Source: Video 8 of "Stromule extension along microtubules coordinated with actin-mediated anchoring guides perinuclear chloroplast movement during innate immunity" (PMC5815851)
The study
The authors film stromules, thin stroma-filled tubes that emanate from chloroplasts, in epidermal pavement cells of Nicotiana benthamiana leaves. They study how stromules and chloroplasts behave in relation to microtubules and actin filaments, with and without cytoskeletal inhibitors or an immune response.

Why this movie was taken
It is a time-lapse of chloroplast bodies and stromules together, without a cytoskeleton marker. The plants are transgenic for NRIP1-Cerulean (called NRIP1-CFP in the caption), a fluorescent fusion that marks the chloroplast stroma, including stromules (cyan). Chlorophyll autofluorescence is also recorded (red; the colour is inferred from the frames and another video). No inhibitor or immune trigger is mentioned for this movie. Single panel, confocal microscopy, one image every 10 s; the printed clock runs from 0 to 590 s. Scale bar 10 µm. Whether each frame is a single plane or a projection is not stated.

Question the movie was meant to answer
How do chloroplast bodies and their stromules change in shape and position over about ten minutes, and is there any relation between the two?

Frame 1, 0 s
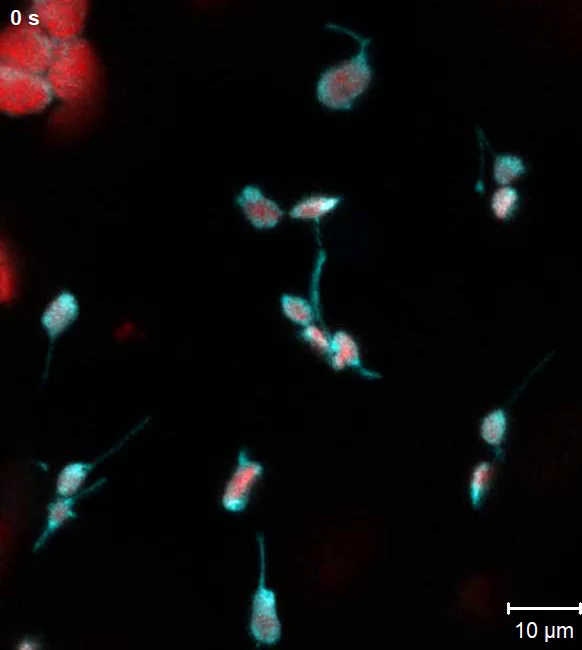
Pavement cells of the leaf epidermis carry small, sparse chloroplasts in the thin cytoplasm that a large central vacuole presses against the wall. Each chloroplast has chlorophyll-bearing thylakoids bathed in stroma, and its double envelope can be drawn out into a stromule, a tube that holds stroma but no chlorophyll. NRIP1-Cerulean fills that stroma, so it traces body and tube together, while chlorophyll autofluorescence marks the body alone. In other work, stromules extend and retract over seconds to minutes, guided along microtubules and anchored to actin. Neither filament is labelled here, so the movie can test whether a body's movement follows its stromule, but not directly what pulls.

At the start, most of these chloroplasts already bear stromules without any stated immune trigger. Many are single, tapering tubes several micrometres long; one bends sharply near its base, and one chloroplast of the lower left pair sends out several projections, giving it an angular outline. In the central group, a thicker tube runs up from three clustered chloroplasts toward a thin one descending from a spindle-shaped chloroplast; whether they join or merely meet is unclear. Pointed bodies and stroma-rich ends hint at tension on the envelope, but one frame cannot show it. The large, packed, chlorophyll-rich chloroplasts at the upper left probably belong to underlying mesophyll.

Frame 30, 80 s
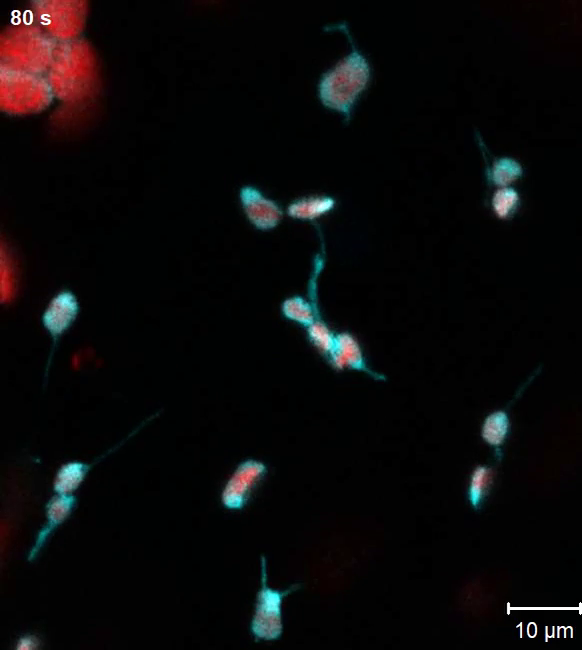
Stromules are remodelling much faster than the bodies that bear them move: bodies shift by about a micrometre or less, while tubes grow or retract by several. Each tube behaves independently, even on one chloroplast. The lowest chloroplast holds its stromule near full length until about 50 s, then draws in roughly 3 µm by 80 s as a second tube emerges at an angle from the same end. In the lower right pair, the upper chloroplast's long stromule draws back about 3.5 µm between 40 and 60 s and then stops, as if its tip had caught on an anchor. In the lower left pair, one chloroplast loses its side stromule and angular outline while its opposite tube lengthens, and its neighbour's long stromule extends by about 2 µm. At the upper right, a stromule folded back on itself closes up as its bead-ended far arm swings in against the body by about 50 s.

The rod-shaped chloroplast resorbs its short projection and its end rounds off, as expected if a pull on the envelope is released, though internal relaxation would look similar. At the top, the stromule's bend shifts while its tip stays nearly in place, suggesting tip anchorage, and a new projection forms at the opposite pole. Retraction without body displacement probably means that the tip let go, or that the body is held elsewhere.

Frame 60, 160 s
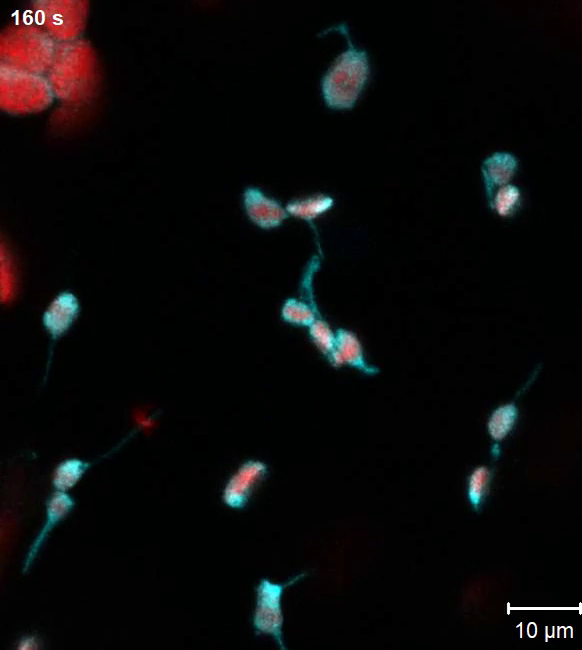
One chloroplast now moves along the line of its stromule. In the lower right pair, the upper body shifts just over 1 µm toward its long stromule's tip, which stays in place throughout the interval, so the tube shortens from the body end. That fits a tip held fixed while the tube draws the body in, though a body pushed or carried along the same track would look similar. Behind it, the short opposite tube becomes a stromal bead on a thin neck.

At the upper right, the folded stromule draws in at its apex by about 130 s but does not vanish: a strand stays alongside the pair and reaches the companion chloroplast, where it may act as a tether. The upper body broadens and shifts by less than 1 µm toward the side where the tube stood. Elsewhere, tubes still turn over without such coupling: the lowest chloroplast loses its upright tube after 140 s but lengthens its side tube and sends a new one from its opposite pole, with its body almost still. The top chloroplast resorbs its new projection. Opposing attachments could hold such bodies in place.

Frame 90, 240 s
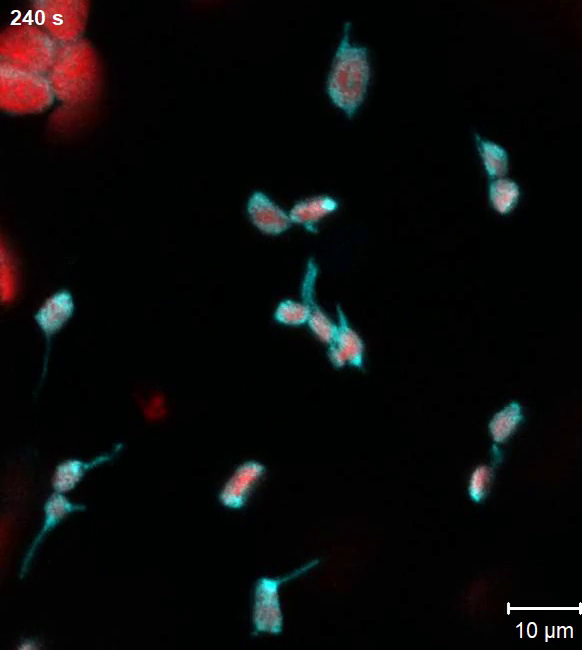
Several stromules let go within the same short window, and their bodies mostly stay put. Between 220 and 240 s the lower left pair's long stromule withdraws about 6 µm and thickens, as expected if its tip was released and stroma and envelope fell back into a shorter tube; its neighbour grows a side projection. The lower right stromule also collapses, and its body, which had been creeping along it, barely advances further, consistent with a lost anchor. The top chloroplast's tube now ends near its former bend, so that bend was probably an attachment point.

In the centre, the thin tube retracts by 170 s while the thick one stays extended, so the two were probably only meeting, and the thick tube has its own support. One clustered chloroplast withdraws one stromule and extends another from its opposite side.

Coupling reappears at the upper right: a new projection forms from about 200 s, and the body narrows and shifts about 1.5 µm toward it, consistent with a pull, though shared transport remains possible.

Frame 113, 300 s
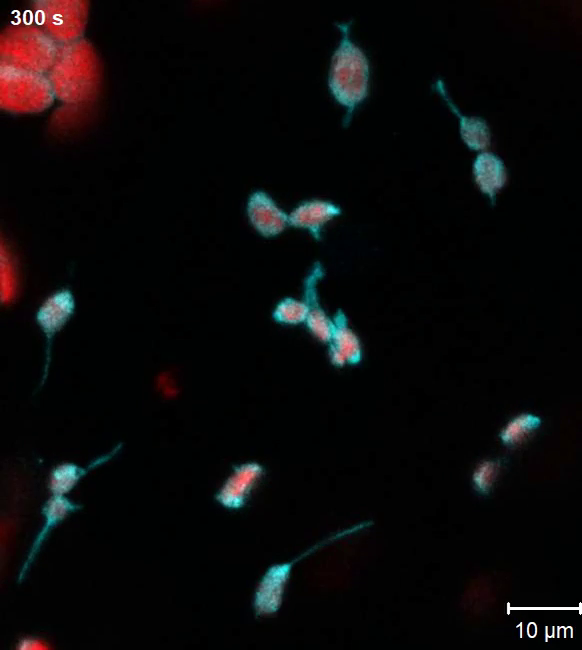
Stromule extension now precedes body movement, the clearest evidence so far that a tube can lead its chloroplast. At the upper right, the new stromule lengthens by roughly 9 µm between 240 and 260 s, most of it in the last 10 s, while its body moves only about 1 µm. The body then follows by about 3 µm, mostly after 280 s, while the tip ends near its 260 s position and the tube shortens from the body end. Tip anchorage followed by pulling fits this order well, although the motor and filament remain unseen. The companion chloroplast travels almost as far without a visible leading tube, so it is probably tethered to the first or carried along; its new rear projection suggests drag.

The lowest chloroplast's side stromule doubles to about 13 µm after 260 s, and its body tilts and shifts 2–3 µm that way. This time the tip is still advancing.

In the lower right pair, the upper body turns and moves about 2 µm without a long stromule, so other forces also move chloroplasts. The top chloroplast stays nearly still between its forked upper tube and a growing lower one, consistent with opposing anchors.

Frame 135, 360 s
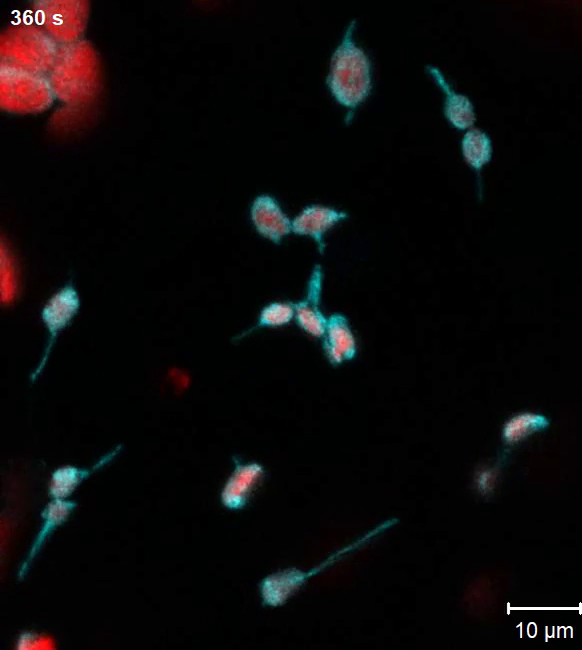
A tube's growth is again followed by movement of its body. The lowest chloroplast's stromule lengthens to roughly 18 µm by 340 s while the body only tilts. By 360 s the body has swung into line with the tube, but the tip has also drawn back about 2 µm, so pulling and partial release are probably mixed.

At the upper right, both bodies advance a further 3–4 µm along the leading tube, whose tip moves about 2 µm the same way. That tube kinks at 320 s, so it was briefly slack; the fixed tip and steady pull proposed earlier are too simple, and pushing or shared transport may contribute. The companion's rear tube lengthens to about 4 µm as its body leaves, supporting a trailing attachment.

In the central cluster, the left chloroplast's outer end sharpens by 340 s, then sends out a stromule about 4 µm long by 360 s. Its body creeps about 2 µm that way, starting before the tube appears, so a long stromule is not needed to begin movement.

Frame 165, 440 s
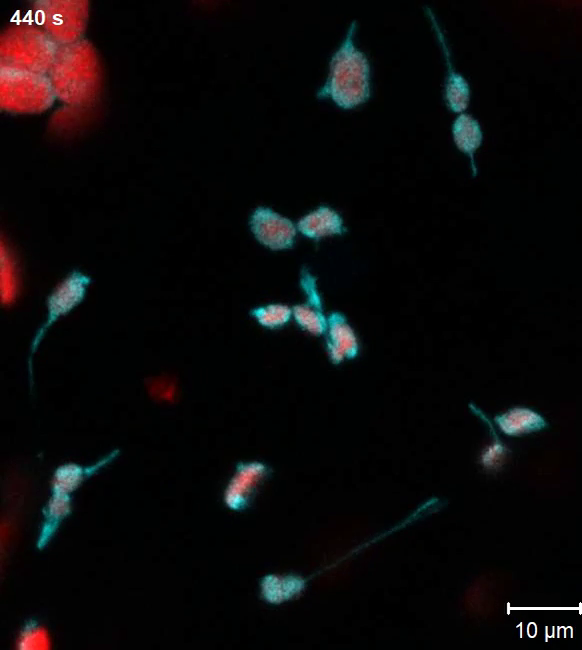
Stromule extension again leads body movement, but only in some chloroplasts. At the upper right, the leading tube stays short until 400 s, then shoots out about 7 µm by 410 s. It draws back partly and re-extends, and both bodies advance about 2 µm, mostly after 420 s. This repeats the earlier order. The companion's rear tip now moves with its body, so the trailing attachment probably slipped. In the lower right pair, a tube lengthens from the junction of the two chloroplasts by 420–430 s and by 440 s meets the lower body, which has moved about 3 µm toward it, although it also comes into focus, so some of this may be depth change.

The lowest chloroplast's tip advances 6–7 µm while its body stays put and its stroma parts into two lobes. The envelope may be yielding before the body moves, but the start of division could look similar. The leftmost chloroplast moves about 2 µm away from its tube, which lengthens behind it like a tether. In the lower left pair, the second chloroplast's downward tube, which had been creeping outward, withdraws about 5 µm by 400 s with little body movement, so release alone does not move a chloroplast.

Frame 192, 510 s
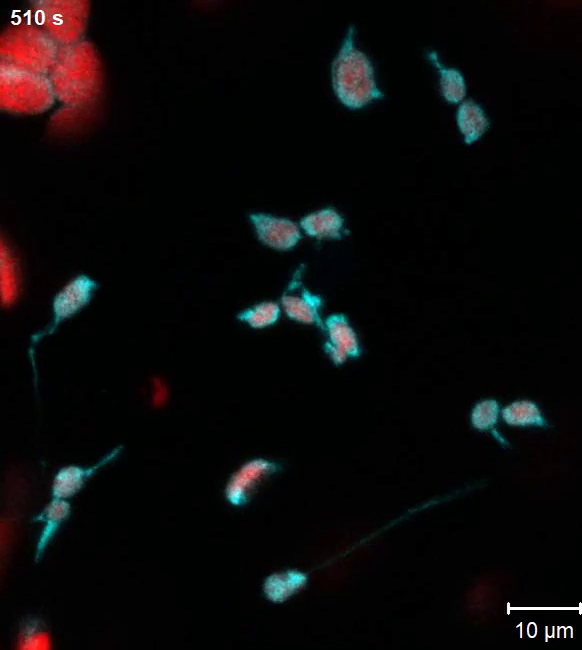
A chloroplast now travels most of its way after its stromule has already shortened, so a long tube need not be present while the body moves. In the lower right pair, the lower chloroplast's tube shrinks to a stub by 460 s as the body creeps about 1.5 µm. The body then bulges that way and jumps about 4 µm between 470 and 490 s, stopping near the old tip site, with a tube now trailing behind. A short tether or the envelope itself may have pulled it, but direct transport of the body fits too.

Elsewhere, tube changes bring little movement. At the upper right, the leading tube shortens by about 6 µm by 480 s with its body advancing less than 1 µm. The lowest chloroplast's stromule reaches roughly 28 µm with its body almost still, and the top chloroplast extends a 5 µm side tube and withdraws it by 490 s. The leftmost tube kinks sharply from 480 s, suggesting a contact point along its length.

In the central cluster, the thick tube parts after 490 s into a thin tube and a stromal clump, so it may have been two bundled stromules rather than one. The middle body shifts about 1 µm in that same step and its neighbours less.

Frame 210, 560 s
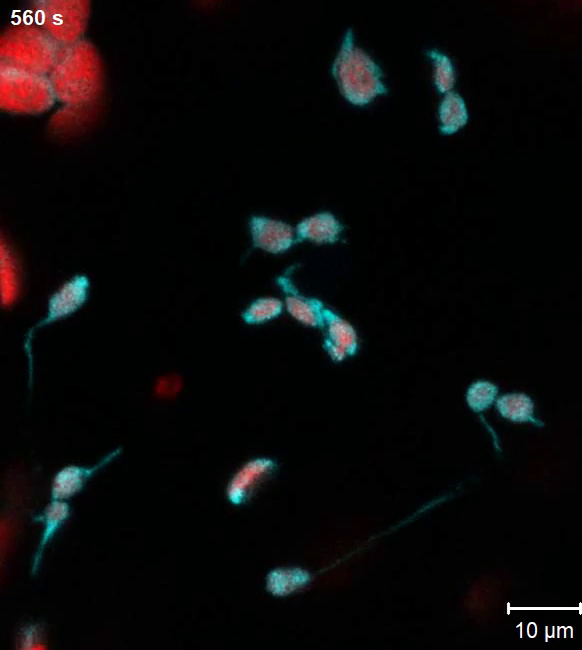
Chloroplast bodies now move both toward and away from their stromules, so a tube can act as a lead or as a trailing tether. At the upper right, both bodies advance another 2–3 µm while the leading tip stays almost in place and its tube shortens from the body end, which again fits an anchored tip. In the lower right pair, the body bearing the rear tube elongates at 530 s, then moves nearly 3 µm away from the tip. The tube first stretches between them, then its tip extends outward by 550 s, so passive drag alone does not explain its growth. The force on that body must come from elsewhere.

The top chloroplast re-extends its side tube by 540 s and loses it by 550 s, barely moving. Repeated growth from one site suggests a lasting filament contact there, though none is seen. The lowest chloroplast, despite its very long stromule, creeps under 1 µm, so tube length does not predict movement. In the central cluster, the stromal clump spreads into a strand beside the bodies, which hardly move.

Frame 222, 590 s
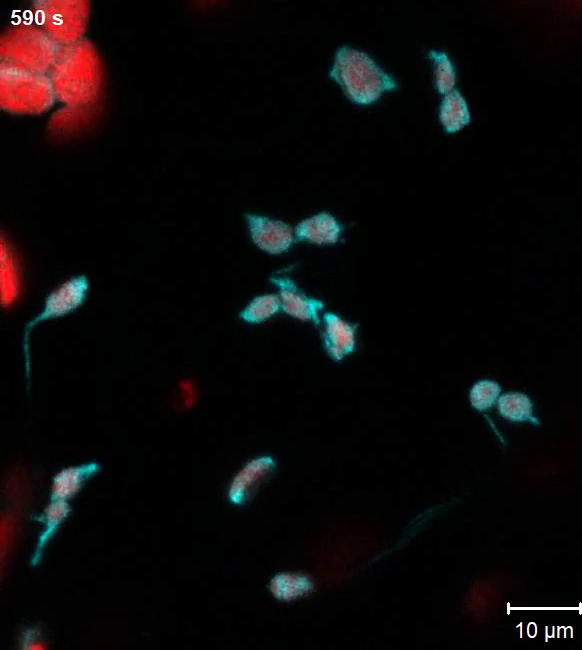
The cell ends the movie releasing several stromules, again with little movement of the bodies. Between 580 and 590 s the lower left pair's upper stromule draws in about 3 µm and thickens, as expected if stroma returns after tip release. The top chloroplast resorbs its upper tube by 580 s while its side projection lengthens, and in the centre one chloroplast loses a lower projection and forms a short one at another corner.

The lowest chloroplast's long tube dims near its base by 580 s, and at 590 s only a faint, frayed distal stretch remains, with no visible link to the body, which shifts less than 1 µm. This is weak evidence of a break: the focus changes across the whole field at 590 s, with deeper chloroplasts brightening and the rod-shaped one dimming. The tube may simply have left the focal plane, and the fraying could be movement during the scan.

Over ten minutes, some stromules extended ahead of their bodies' movement, consistent with guidance or pulling. Many others turned over without it, so the coupling probably depends on attachments not seen here.

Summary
Pavement-cell chloroplasts extend their envelope into stroma-filled stromules, marked by NRIP1-Cerulean, while the chlorophyll-bearing body stays compact. Other work ties stromules to microtubules and actin; neither is visible here. Over 590 s, tubes grew, bent, kinked and withdrew within tens of seconds, independently even on one chloroplast. For the first 240 s most bodies moved little, although a lower right chloroplast crept just over 1 µm toward its stromule's fixed tip by 160 s. Three separate stromules shortened at 220–240 s. At the upper right, a stromule lengthened about 9 µm at 240–260 s and its body followed, mostly after 280 s; a similar sequence began by 410 s. That body and its companion ended about 15 and 14 µm from their starts. The lowest chloroplast swung into line with its tube by 360 s, then barely moved as the tube reached about 28 µm by 510 s. By 590 s several stromules had shortened; the longest was only partly visible, in a frame where the focus had changed.

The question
The movie answers partly. Stromules change within tens of seconds, whereas bodies mostly creep, with occasional faster steps and net shifts ranging from under 1 µm to about 15. A relation exists but is conditional. At the upper right, extension at 240–260 s precedes most body movement by 300 s, and the order repeats from 410 to 440 s, with later advance to 560 s. The lowest chloroplast turns toward its tube by 360 s. Against a fixed rule, tubes withdraw with little body movement (220–240 s), a body jumps after its tube has shortened (470–490 s), and another moves away from its tip (530–560 s). Guidance or pulling is plausible; cause is not shown. In the study's companion recording, cytochalasin D left chloroplasts and stromules nearly still compared with the solvent control, so actin probably matters for movement, though that is one field each. In Arabidopsis, stromules also retract quickly when a contact with the endoplasmic reticulum breaks (PMC10726010), so the unseen attachments need not all be filaments.

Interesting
Paired chloroplasts stay together. The upper right pair travels as a unit although only one visibly bears the leading tube; at 130–210 s a stromal strand lay along both. They may be tethered, incompletely divided or carried on one track. The shared movement is clear; the link is a guess. An envelope marker, a division-ring marker and photobleaching of one stroma would test it; severing the leading tube by laser would test whether it tows both.

A stromule may seem to detach. At 590 s the lowest chloroplast's distal tube has no visible link to its body, but the focus changed across the field in that frame, so focus loss is the likelier reading. Fast z-stacks and photobleaching of the body would test continuity.

A small chlorophyll-fluorescent object without detectable NRIP1-Cerulean wanders between the lower left pair and the central cluster, probably as one object, since it can be followed in small steps (typically about 1 µm in 10 s) through nearly the whole movie. It lies over the outer part of a lower left stromule at 160–230 s and does not follow that tube when it withdraws by 240 s, so they may only have crossed. It could be chloroplast debris in the vacuole or a chloroplast lacking the marker; confidence in its identity is low. Tonoplast labelling, emission spectra and z-stacks would help.

